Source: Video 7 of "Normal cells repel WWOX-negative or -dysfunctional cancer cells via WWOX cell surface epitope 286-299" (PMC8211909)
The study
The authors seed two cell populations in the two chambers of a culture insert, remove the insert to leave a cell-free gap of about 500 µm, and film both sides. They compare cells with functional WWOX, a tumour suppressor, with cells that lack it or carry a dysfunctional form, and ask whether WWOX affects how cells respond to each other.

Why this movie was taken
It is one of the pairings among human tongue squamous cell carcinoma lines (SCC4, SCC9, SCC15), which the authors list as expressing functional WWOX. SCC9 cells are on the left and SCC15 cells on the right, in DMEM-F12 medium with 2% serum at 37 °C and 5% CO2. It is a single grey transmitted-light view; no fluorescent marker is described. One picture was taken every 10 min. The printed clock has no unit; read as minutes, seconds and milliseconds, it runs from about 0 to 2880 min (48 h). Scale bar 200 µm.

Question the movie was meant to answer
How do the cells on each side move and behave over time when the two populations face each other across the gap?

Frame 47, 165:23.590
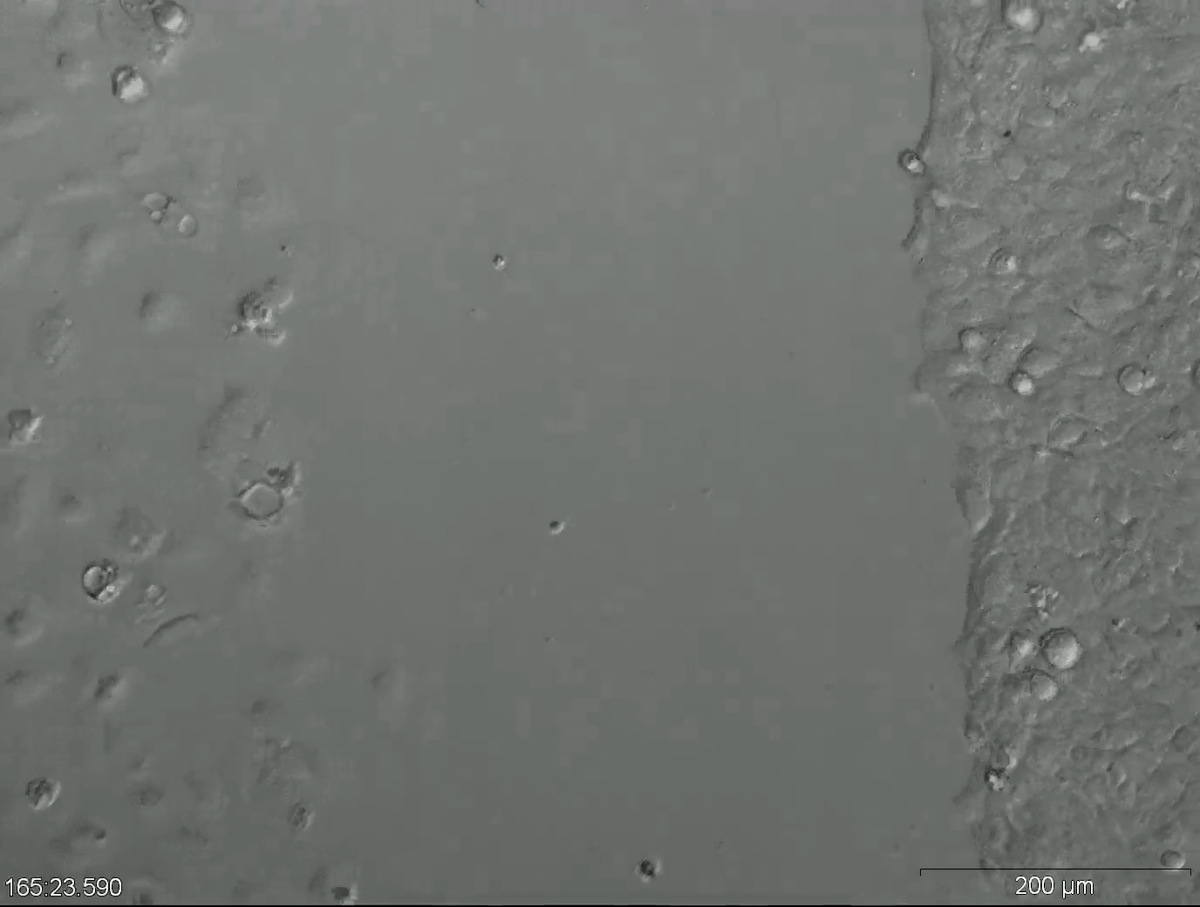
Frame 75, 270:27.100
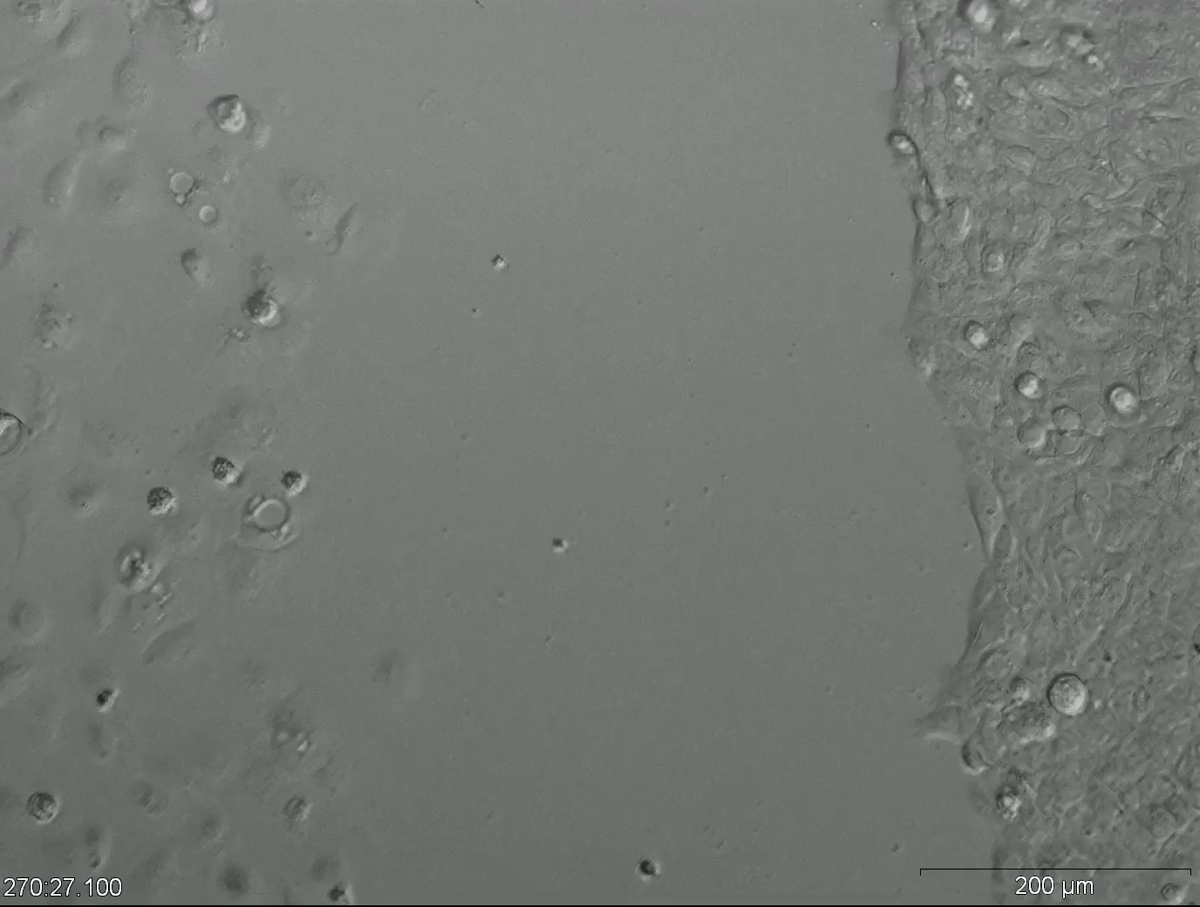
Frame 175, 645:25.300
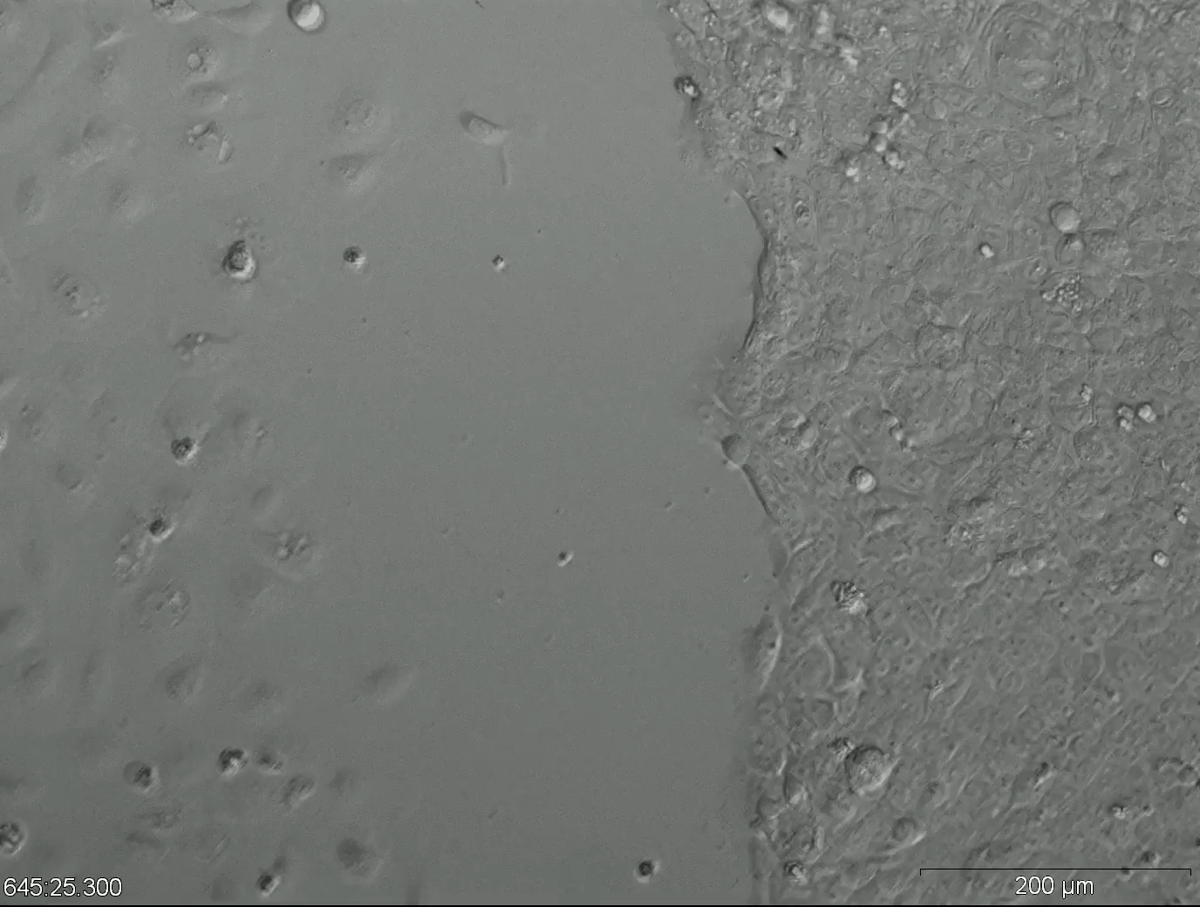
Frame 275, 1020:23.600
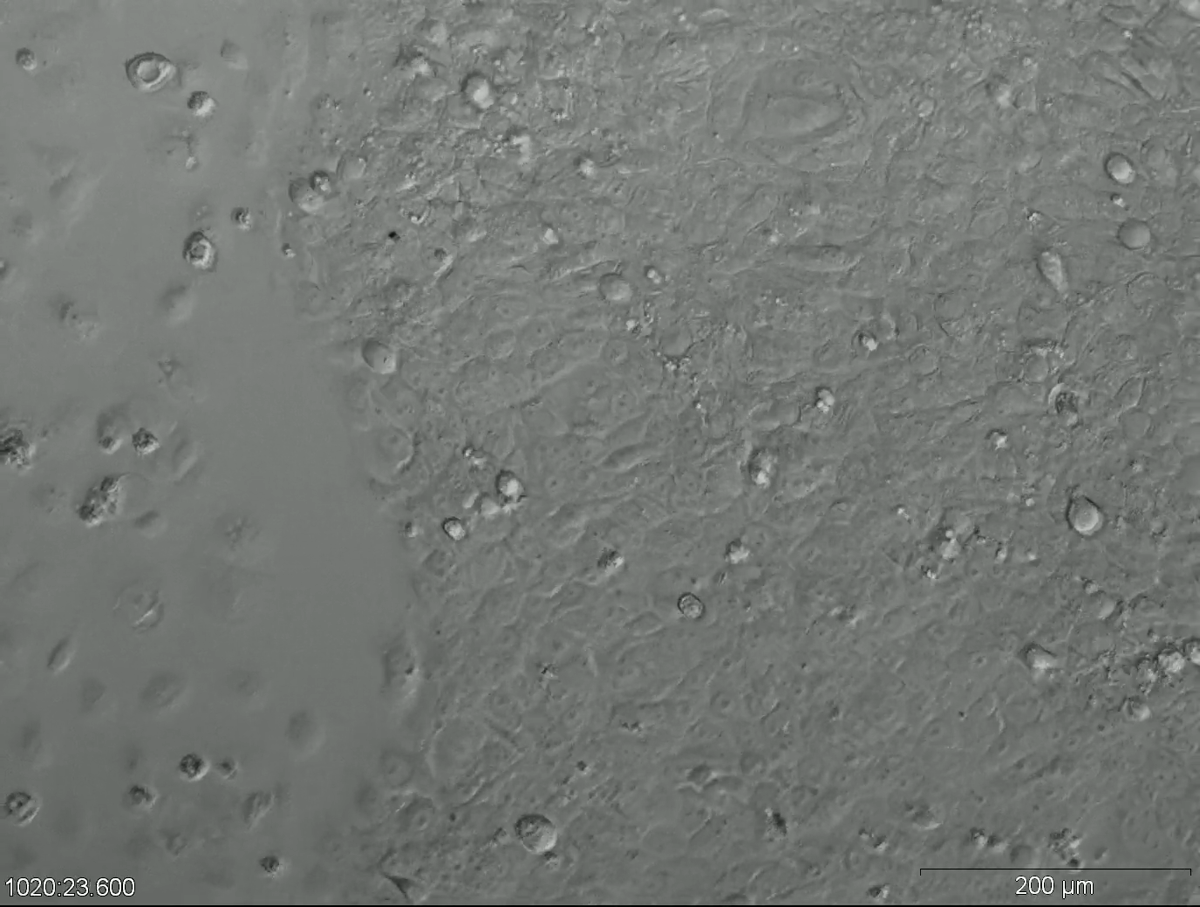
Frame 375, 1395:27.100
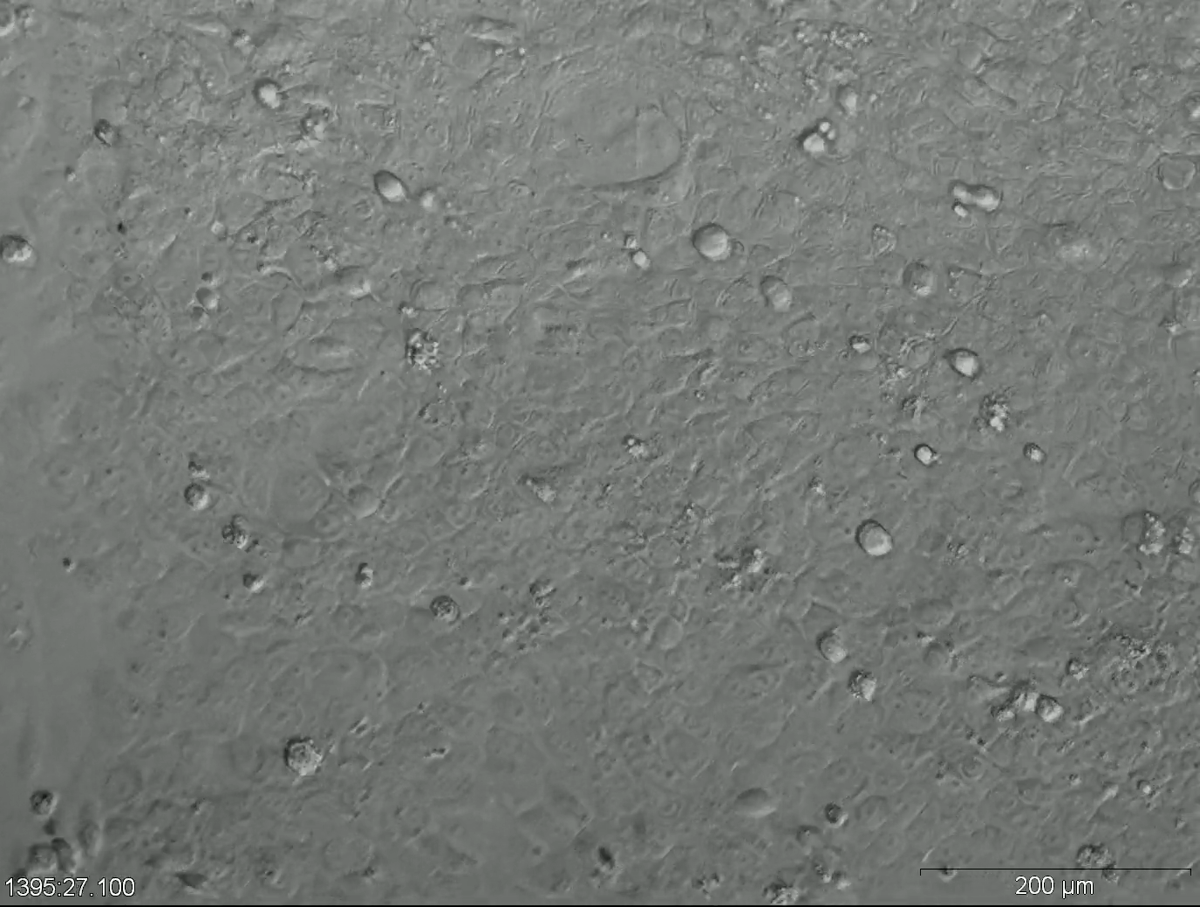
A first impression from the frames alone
An SCC9 cell starts moving away while SCC15 is still far off, before a nearer neighbour moves. Seen: the granular round cell holds nearly still from about 405 to 735 min, then shifts roughly 10-15 µm away from SCC15 by about 810 min and keeps going. At 810 min the thick SCC15 edge is roughly 190 µm away. The small dark cell lying between them has not moved, and does so only by about 900 min. A smooth elongated body appears beside the granular cell on its retreating side from about 810 min, perhaps the flat cell carrying it. Inference: simple pushing should move the nearer cell first, so this order suggests early repolarisation, a diffusible or substrate-borne cue, or force passing through flat cells while the dark cell sits loosely attached. Random crawling of one cell is also possible, and the first shift is small.

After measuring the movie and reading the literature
One cell's early drift may be random crawling
One granular body at the SCC9 margin moved about 13 µm away from the SCC15 sheet while the sheet was still roughly 185-285 µm off, but one such move in one film cannot be told from the ordinary wandering of SCC9 cells, and the "nearer neighbour" that stayed put looks like a loose body that cannot test pushing.

The first reader saw one granular SCC9 body retreat while the SCC15 sheet was distant, before a dark body between them moved. The order is real. The granular body shifted 12.9 µm away from SCC15 between 735 and 810 min, while a gap speck and the dark body stayed in place. The sheet's edge was then about 270-285 µm away, closing to about 185-190 µm.

The decisive tests, SCC9 alone, conditioned medium and replicate fields, are not in the supplied movies. The cause therefore stays untested.

The available evidence favours ordinary crawling. The body appears to ride on a flat cell that extends down-left from about 705-750 min. It was not still before: it moved 17 µm along the gap earlier, and toward SCC15 just before the event. Its retreat faded by 855-930 min; steady retreat began near 930-945 min, when cells driven ahead of SCC15 were under 40 µm away.

The dark body is a poor comparison. It had rolled about 65 µm in one interval without visible protrusions, which suggests a loose or dead cell. Among the three other objects nearer SCC15, one moved 34 µm toward it and two moved 5-7 µm away.

Before 675 min, 30 of 139 objects-in-windows moved at least 13.1 µm, but only 4 of 139 moved at least 12.8 µm leftward. In 735-810 min it was 3 of 22 (p=0.054), in a window picked to contain the event. Other measurements also lean against my reading: the granular body made no such leftward move in its 18 earlier overlapping windows, and 17 of 23 objects drifted leftward in 675-750 min. Yet the mean drift has intervals including zero until 825 min and follows an opposite swing. Clear retreat appears in 900-975 min (5 of 22, p=0.003) and is strongest within 100 µm of the sheet.

The paper already reports SCC9 retreat and attributes it to pushing. Supplementary Figs 5d and 3a13 label SCC9 retrograde, although the tracks in 3a13 mostly cluster near the origin and one wanders far. Supplementary Table 1 lists the same pair as anterograde. The nearest opened papers describe turning back at 10-50 µm in other cells (PMC6529460) and displacement of sparse by dense tissue (PMC9276766). Nothing is established as new. Verdict: a real small movement by one body in one film, about 70% likely to be ordinary crawling, with a weak, unreplicated hint of earlier backward bias.

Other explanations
1. Long-range diffusible or substrate-borne cue. For: the shift precedes visible contact; 17 of 23 objects leftward in 675-750 min; 3 of 22 large leftward moves in 735-810; objects 250-400 µm away average -4 to -7 µm per 75 min in windows starting 675-795. Against: with the granular cell excluded, mean drift is -3.5 µm [-7.2, 0.6] (675-750), -1.2 [-4.4, 2.4] (750-825) and -3.6 [-6.4, -0.7] (825-900); an opposite swing, +3.0 [0.9, 5.0], came in 600-675; the nearest living object advanced. No test of a cue was possible. About 12%.

2. Force through flat cells or unseen lamellae. For: upper SCC9 cells at x about 350-515 are approached or met by the SCC15 edge from about 750 min. Against: no link to the granular cell is visible in contrast-stretched frames before about 945 min, though thin lamellae could be missed. Untested. About 12%.

3. Direct pushing by the visible SCC15 edge at 735-810 min. The gap was 185-285 µm. About 3%.

4. Flow or stage drift. The gap speck and dark body do not move with it. Under 3%.

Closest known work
PMC8211909 (source; opened, passages): same movie; reports SCC9 retreat and calls it pushing. It does not analyse movement before contact.

PMC6529460 (same group, 2019; opened, passages): nearest for the remote-cue idea. WWOX-negative cells turn back at 10-50 µm from WWOX-positive cells and the authors state that both sense each other from a distance (MIF, Eph/ephrin). Same assay; different cells, shorter turning range.

PMC9276766 (2022; opened, passages): denser tissue displaces less dense tissue after collision. Fits the later close-range displacement; does not address movement before contact in the passages read.

PMC5550979 (abstract only): Eph/ephrin contact repulsion.

Left as new: nothing established. A pre-contact backward bias of SCC9 would differ from these in range and cell type, but it is not shown here. Two further searches found no closer case.

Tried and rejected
- Stage drift: rejected with the fixed gap speck. Two other seeded specks tracked unreliably and were not used.
- Whole-field displacement map: sign change near 660 min, but windows overlap. One value per object gave weaker evidence.
- First front mask merged with SCC9 bodies from 810 min (upper rows) and 945 min (granular cell's rows); replaced by a 45-px opening. Late distances are approximate.
- Distance-binned errors assume five overlapping windows equal one sample; I relied on per-object counts.
- My first count left out the granular cell and used windows that missed 735 min; the corrected count (3 of 22) is less favourable to random crawling and is now reported.
- Positive control: the same tracker finds strong close-range retreat after 810 min, and 5 of 22 large leftward moves against 4 of 139 in 900-975 min, p=0.003.

